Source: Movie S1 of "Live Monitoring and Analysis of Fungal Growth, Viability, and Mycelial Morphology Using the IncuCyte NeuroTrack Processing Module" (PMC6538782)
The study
The authors take NeuroTrack (NT), image-analysis software made to trace neurites of cultured neurons, and test whether it can measure hyphal length and branch points of pathogenic fungi in time-lapse images.

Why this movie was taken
It is part of the test of fluorescence-based tracking. Spores of GFP-expressing Aspergillus fumigatus Af 293 were seeded at 10^4 per well (96-well plate, RPMI plus 2% glucose, 37°C), without drug or immune cells. Four panels: top left, phase contrast plus GFP; bottom left, GFP alone (green, the fungus's own label); top right, phase with the mask computed from the phase image, NT (P), pink; bottom right, phase with the mask computed from the green image, NT (G), yellow. Pink and yellow are software overlays, not stains. Images hourly, 10× objective; the caption says 12 h, but the printed clock runs from 0:00 to 10:00 in the frames supplied. No scale bar.

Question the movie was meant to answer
How do the phase-based and fluorescence-based masks compare with each other and with the visible fungus as the culture develops?

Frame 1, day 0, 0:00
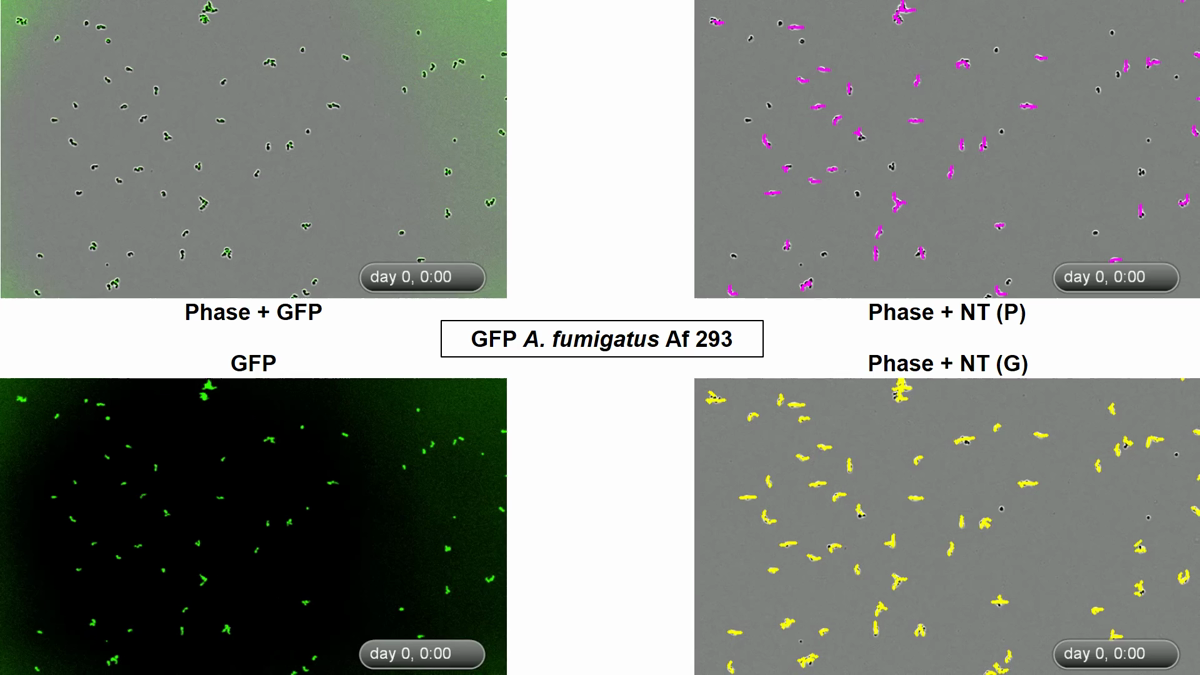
Aspergillus fumigatus spreads by conidia, dormant spores that take up water and swell in warm, sugar-rich medium, then settle on a growth axis and push out a germ tube. Vesicles carrying membrane and wall-building enzymes feed the tube's tip, so it lengthens into a hypha that later branches, and many hyphae make a mycelium. GFP made by the fungus marks cells that express and retain it. With no drug or immune cells, the experiment follows unhindered growth and asks whether software made for neurites measures it faithfully.

The population is already at early germination: many cells are short, often bent rods, probably a swollen conidium with its first germ tube, while others are still compact and round. Because germination of this species usually starts about 4 to 8 hours into culture [PMC8389518], clock zero probably falls well after seeding. A few germlings sit in clumps, as sticky, hydrophobic conidia often do. Essentially all the bodies fluoresce; the diffuse glow at the field's edges is background, not fungus.

The masks already disagree. NT (P) skips about a third of the bodies, mostly compact ones, whereas NT (G) marks nearly all, missing a few. Both draw strokes that run past the ends of the short cells they do mark, and NT (G) adds bends and side arms, so either mask overstates the size of a detected cell at this stage.

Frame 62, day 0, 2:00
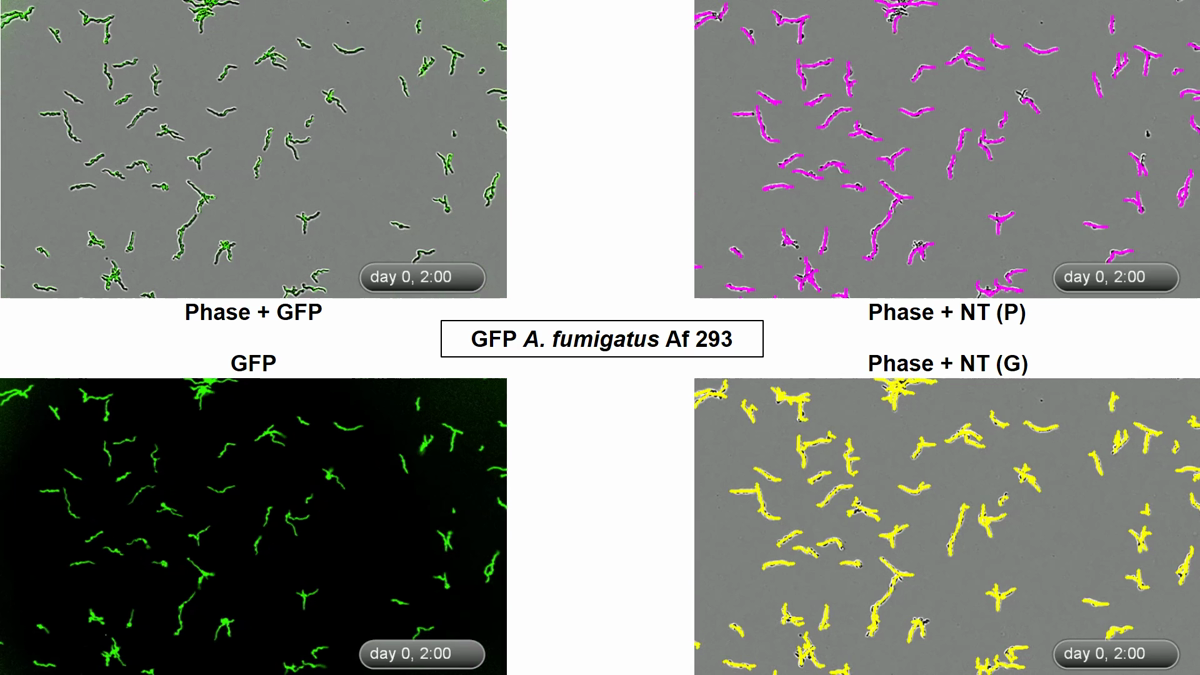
The germlings have moved from emergence into sustained tip growth: almost every body is now a wavy tube, typically about three times its starting length, and more length was added in the second hour than in the first. No new bodies are needed to explain the gain. GFP fills the tubes along their length, as expected if cytoplasm is made and carried forward with the tip. Many germlings now have two or three arms, probably from second germ tubes or early branches, though some come from neighbours that started clumped. One apparently long hypha is a chain of germlings that were separate at 0:00 and have grown into contact; fusion cannot be judged here. Germination is not fully synchronous, as other work on this species also finds [PMC7825634]: one cell toward the right edge is still compact and a second there has barely elongated.

Elongation brings the masks closer: NT (P) now catches most tubes but misses the lagging cell that is still compact and parts of clumps, while NT (G) includes it. NT (G) remains too broad and merges at least one pair of separate neighbours.

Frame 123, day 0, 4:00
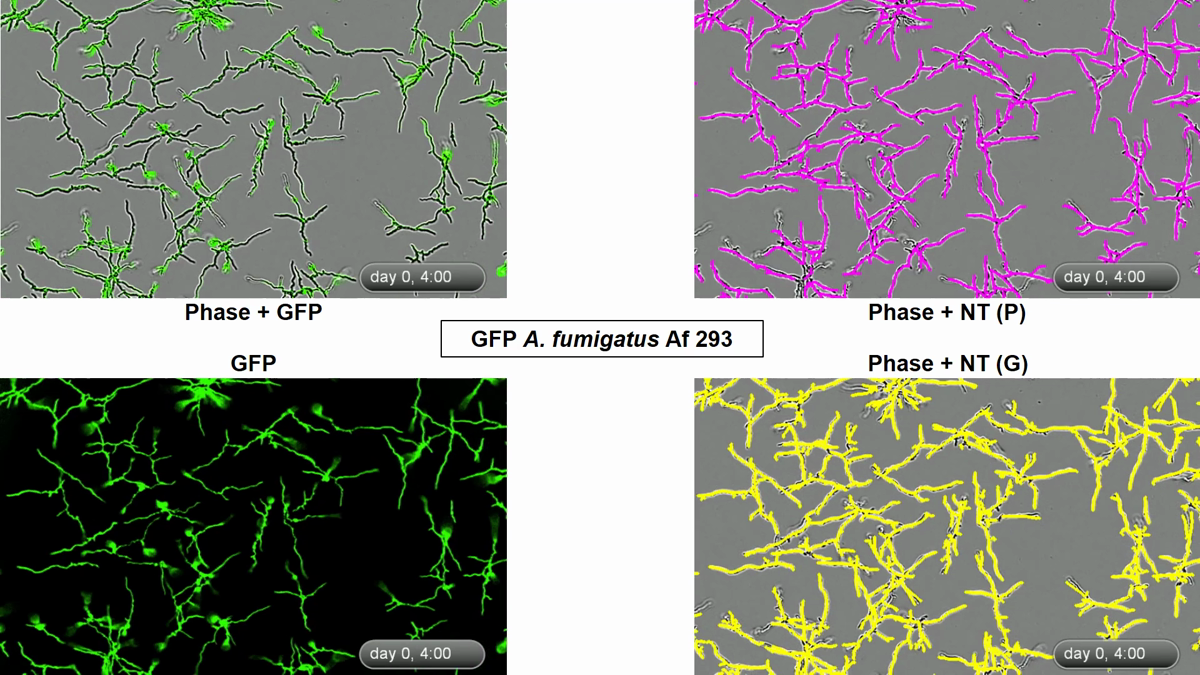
The germlings have become branching hyphae that are joining into an early mycelial mat. Total length rises steeply, with more apparently added in the second hour than the first, as expected when each new branch supplies another growing tip. Not every fork is a branch, though: formerly separate germlings now cross or touch, and fusion still cannot be judged. A tube now lies where the lagging cell sat, so that cell probably germinated late rather than failed.

Blurred GFP patches, most obvious by 4:00, coincide with pale, soft-edged hyphae, so some tips are probably growing out of the focal plane. The patches therefore need not mean more GFP per cell.

Both masks follow the in-focus hyphae well. NT (P) drops many blurred hyphae and the core of the lower-left clump; NT (G) recovers more of these but misses pale hyphae beside the top clump. Its short side spurs on thick bundles could inflate branch counts, just as crossings could in either mask.

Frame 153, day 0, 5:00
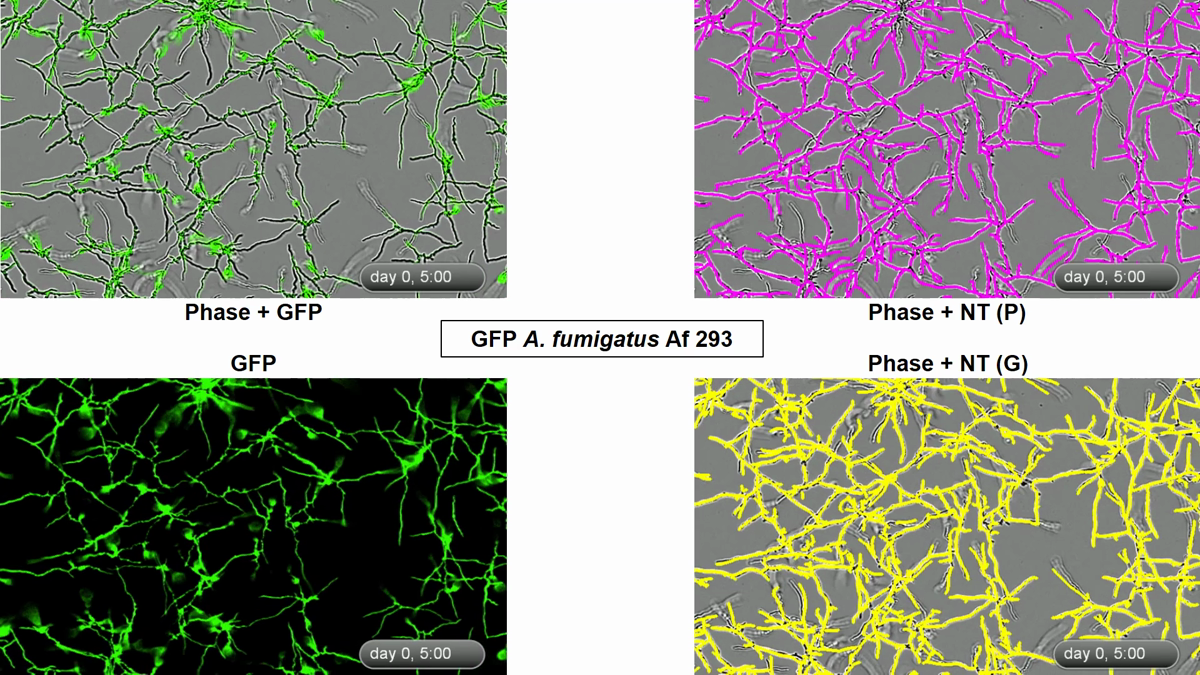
The mycelium is becoming denser as existing tips advance and side branches enter the remaining gaps. Isolated hyphal groups now form an almost continuous mesh, although a large open area remains right of centre. Multiplying tips can explain this expansion without new germination; in the related A. niger, tip compartments can sustain their own extension even after the older segments behind them are cut [PMC5519613]. Contacts are much more common, but contact alone does not show that hyphae have fused or share cytoplasm.

More hyphae are pale, wide and blurred, strengthening the view that growth is leaving the focal plane. GFP looks strongest in the clumps and weaker in many new branches; overlapping hyphae and focus could explain this without a difference in expression.

The masks now fail differently. NT (P) follows some blurred hyphae but traces both edges of several, so one hypha can be counted as two. NT (G) leaves many pale hyphae unmarked, especially along the lower edge and beside the top clump, so its earlier advantage with blurred growth no longer holds generally.

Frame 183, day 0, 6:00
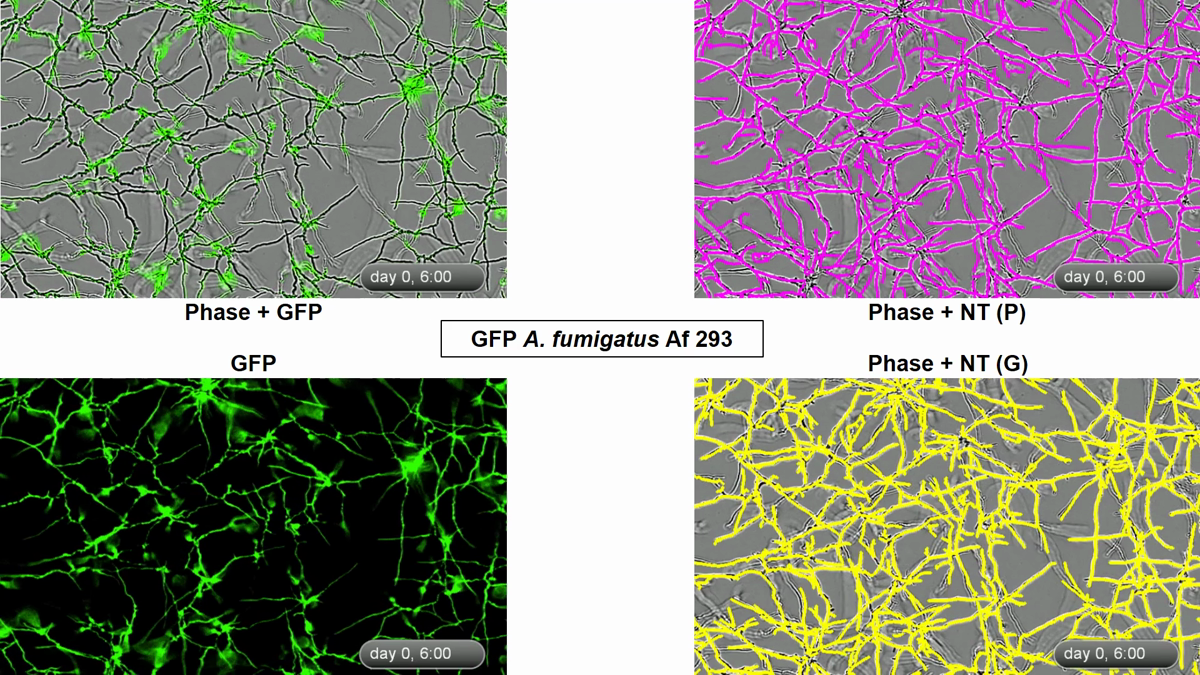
The mycelium is filling its remaining gaps as tips keep extending and side branches enter spaces between older hyphae. New growth has narrowed the open area right of centre, and pale hyphae now cross parts of it. Because broad, soft-edged tubes have also spread elsewhere, the culture is probably becoming a three-dimensional mat, with more of its growth outside the focal plane.

GFP remains dim in many thin outer hyphae but has intensified in the upper-right clump. Hyphae stacking there could explain the increase; higher expression per cell cannot be excluded.

Both masks still follow the sharp network, but neither captures the whole mat. NT (P) now leaves unmarked a blurred hypha beside the open area whose two edges it traced at 5:00, so the same kind of growth can be counted twice and then lost. NT (G) also misses this hypha and others, while adding short spurs around dense clumps. Increasing crossings make apparent branch points less trustworthy in either mask.

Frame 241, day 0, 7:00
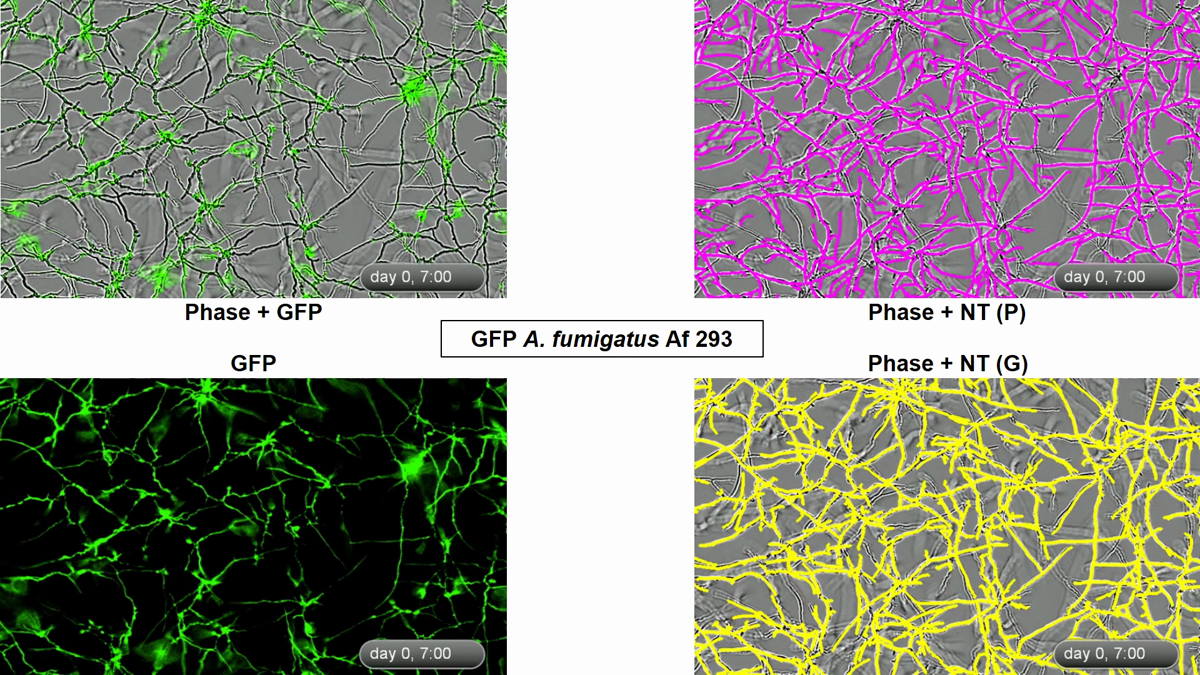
The mycelium still expands by tip growth, but its in-focus layer is slowing: new sharp hyphae add only a few percent to the network this hour, against about a tenth the hour before. Some tips are exceptions. A hypha running down from the upper-right clump has lengthened and curved, a diagonal hypha has pushed farther into the open area, and a thin, GFP-dim hypha has extended across it. Meanwhile, pale, broad tubes have multiplied in most remaining gaps, supporting the idea of a thickening mat.

GFP falls while the fungus grows. Hyphae that stay sharp in phase are dimmer on the whole than at 6:00 and several blurred patches have faded, yet the upper-right clump stays bright beneath a diffuse fan of signal. Movement out of focus cannot explain dimming in the sharp hyphae; less cytoplasm, slower GFP production, bleaching or a change in display range could. Nothing in phase indicates dying cells.

The masks part here. NT (P) traces about a tenth more length, adding pieces of blurred tubes, while NT (G) stops rising because it leaves most pale hyphae unmarked. Each increasingly measures the sharp layer, whose growth really is slowing, and misses part of the growth above or below it.

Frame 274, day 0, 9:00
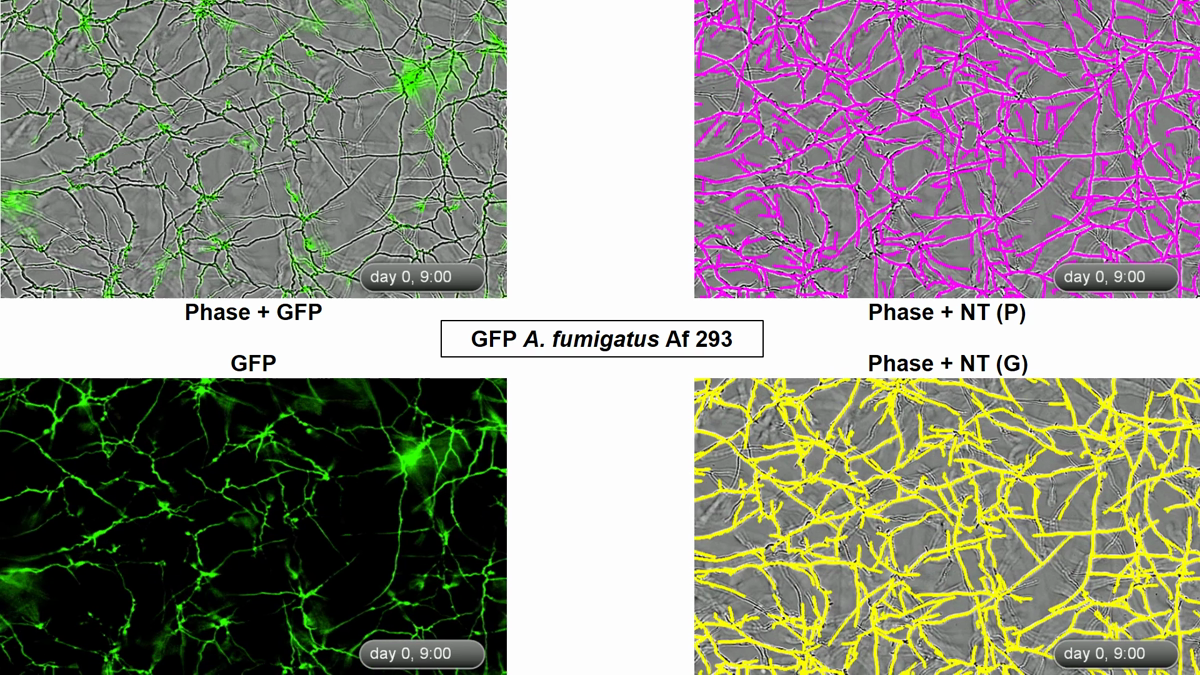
The tips in the sharp layer have almost stopped. A hypha crossing the open area advanced by 8:00 less than a third as far as in the previous hour, then not at all by 9:00; free tips elsewhere also hold still, so crowding at a contact is not the only cause. One hypha ends where it met the side of another by 8:00, and a small GFP spot sits at that contact; fusion is possible but not shown. Faint, overlapping texture still replaces clear background, more slowly in the second hour, so the mat probably goes on thickening at a falling rate. Falling oxygen or nutrients could slow the tips; oxygen is known to fall as submerged A. fumigatus cultures grow dense [PMC8389518], but nothing here measures either.

GFP keeps falling in many sharp hyphae, and the mid-part of that crossing hypha dims while its end stays bright. Around the upper-right clump a diffuse fan spreads and a patch at the left edge intensifies by 8:00, while the bright clump near the lower edge fades. Stacking and changing depth could explain the blurred changes.

Both masks lose about 6% of their traced length. NT (P) drops and regains pieces of blurred tubes and leaves some sharp hyphae unmarked; NT (G) changes fewer hyphae but also declines. No hypha visibly shortens, so the falls are detection failures, whereas the plateau beneath them partly reflects real slowing.

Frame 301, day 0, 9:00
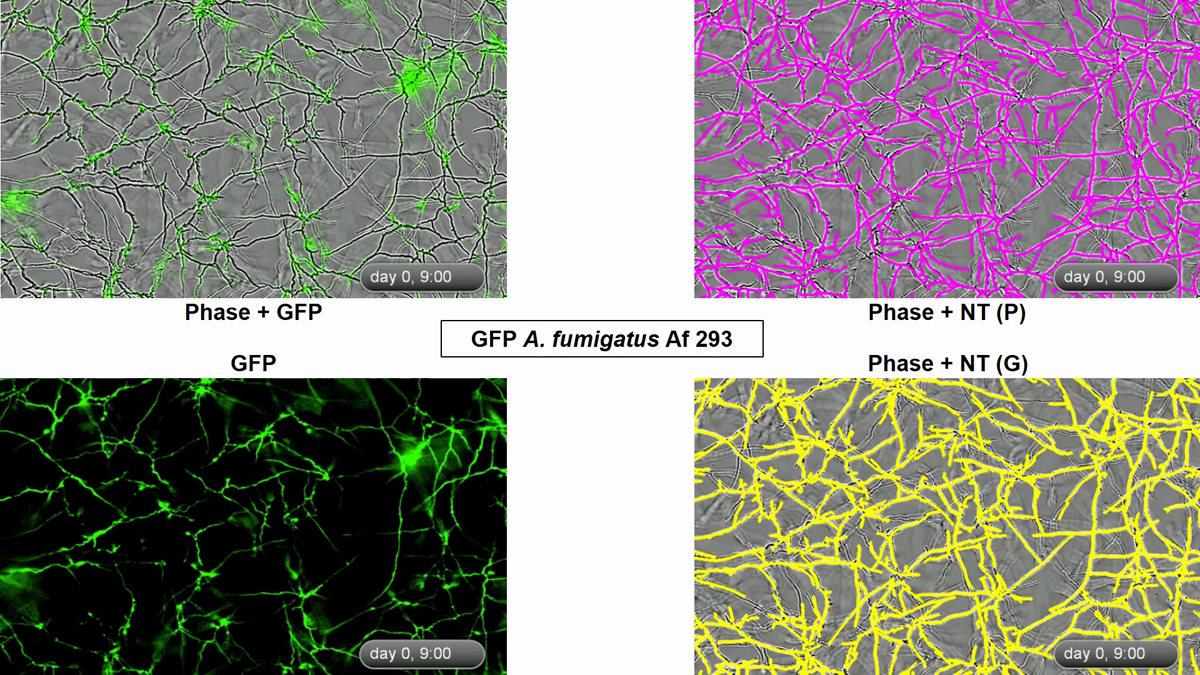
No biological time passes here: the clock stays at 9:00, and the hyphae, GFP pattern and both masks are unchanged because the movie is holding one hourly image. This stillness is not evidence that the mycelium has stopped growing, and the repeated masks do not independently confirm the detection gaps already noted.

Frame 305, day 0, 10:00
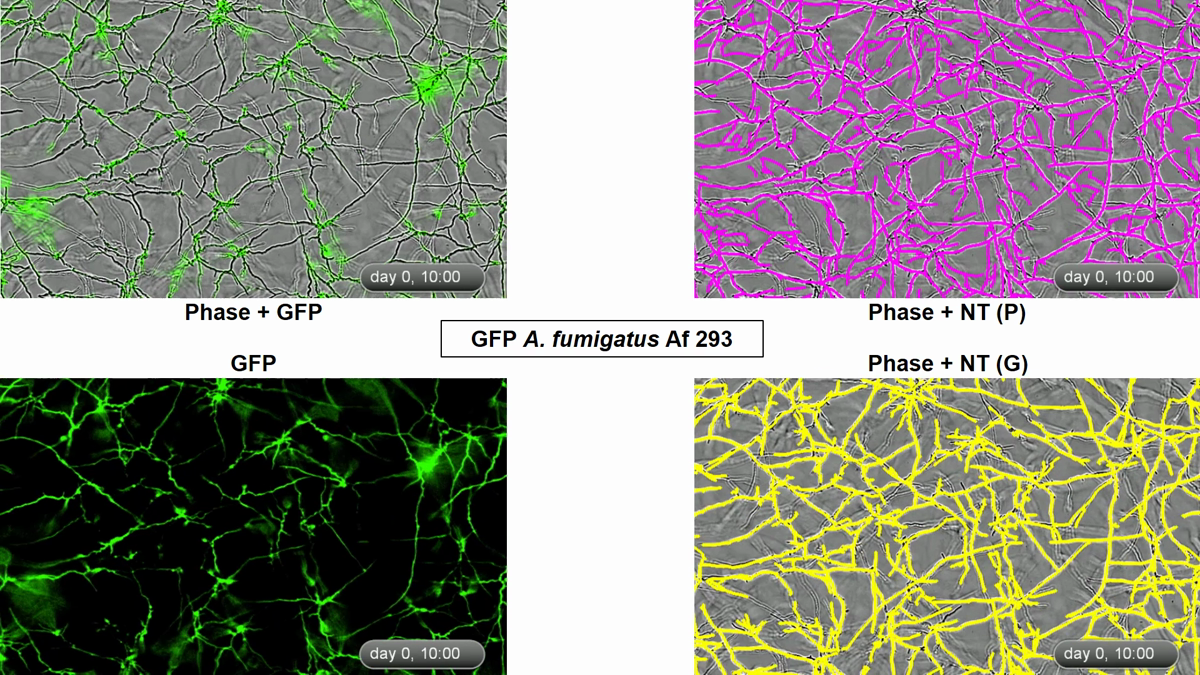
The mycelium's sharp layer stays nearly at rest for another hour. Once a shift of the whole field is allowed for, in-focus hyphae and their free tips keep the same courses and ends, and several pale hyphae just outside focus also hold their positions; hyphae that appear at the left edge came into view rather than grew there. Any continued growth is probably deeper in the blurred layers. The GFP patch at the left edge spreads, but the fan beside the upper-right clump weakens, so blurred GFP gives no clear sign of net gain.

The thin hypha across the open area loses about half the GFP left in its middle, while its end still glows. Phase shows it dark, sharp and unbroken, so defocus is unlikely. Cytoplasm may have withdrawn, or vacuoles may have displaced it, as happens in older hyphal cells of A. oryzae [PMC3004950]; death of a segment cannot be excluded.

NT (P) regains part of its lost length although the network is unchanged, showing that it flickers on blurred tubes. NT (G) follows the brighter hyphae, omits many pale ones and keeps bristling with spurs around clumps. The masks agree best on separated, in-focus hyphae. In this mat, neither small changes in mask length nor a branch count can be read directly as fungal growth.

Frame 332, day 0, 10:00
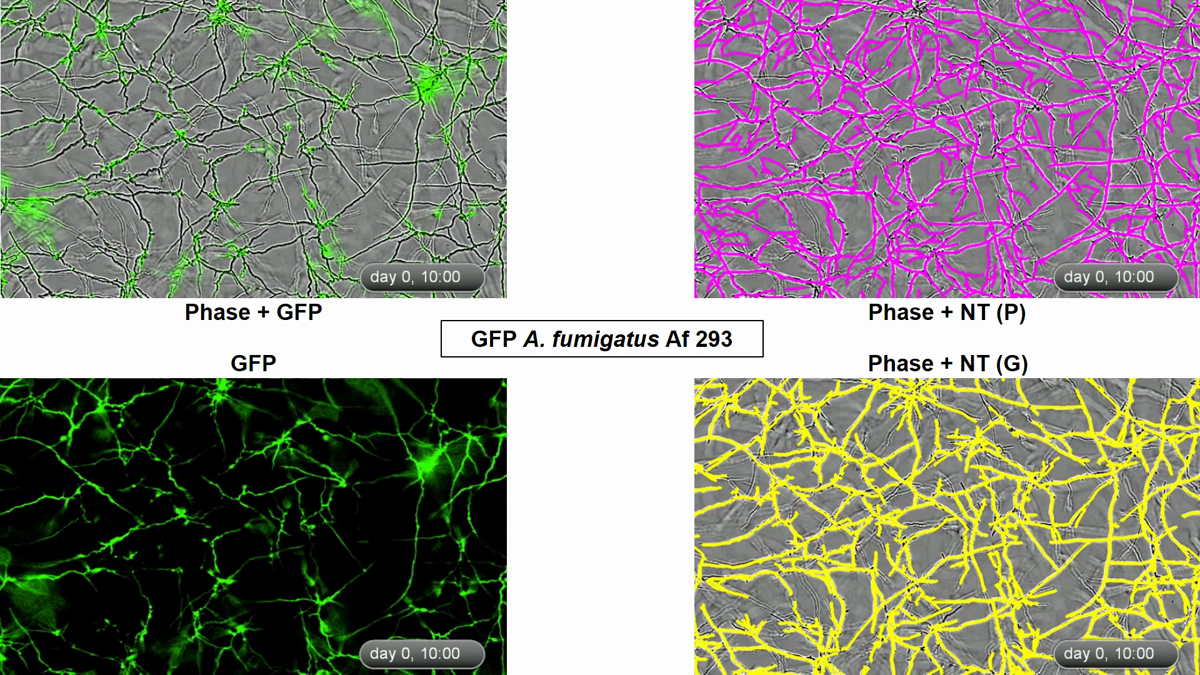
No biological time passes here: the clock stays at 10:00, and the hyphae, the GFP pattern and both masks are unchanged because the movie is holding the last hourly image. This stillness adds no evidence about growth. The evidence that tips had nearly stopped in the sharp layer comes from comparing the hourly images from 8:00 to 10:00. A culture without drug or immune cells can still slow itself: falling oxygen, nutrient depletion or crowding could each check the tips, but nothing here tests them, and slower thickening out of focus may continue.

The mat still has sharp, continuous hyphae with no visible breakage, alongside pale, blurred ones that NT (G) largely omits and NT (P) only partly traces. Because this is the same image, those gaps are not a new measurement, and the earlier reading stands: the masks are most trustworthy while hyphae are separate and in focus, and less so once they overlap and leave the focal plane.

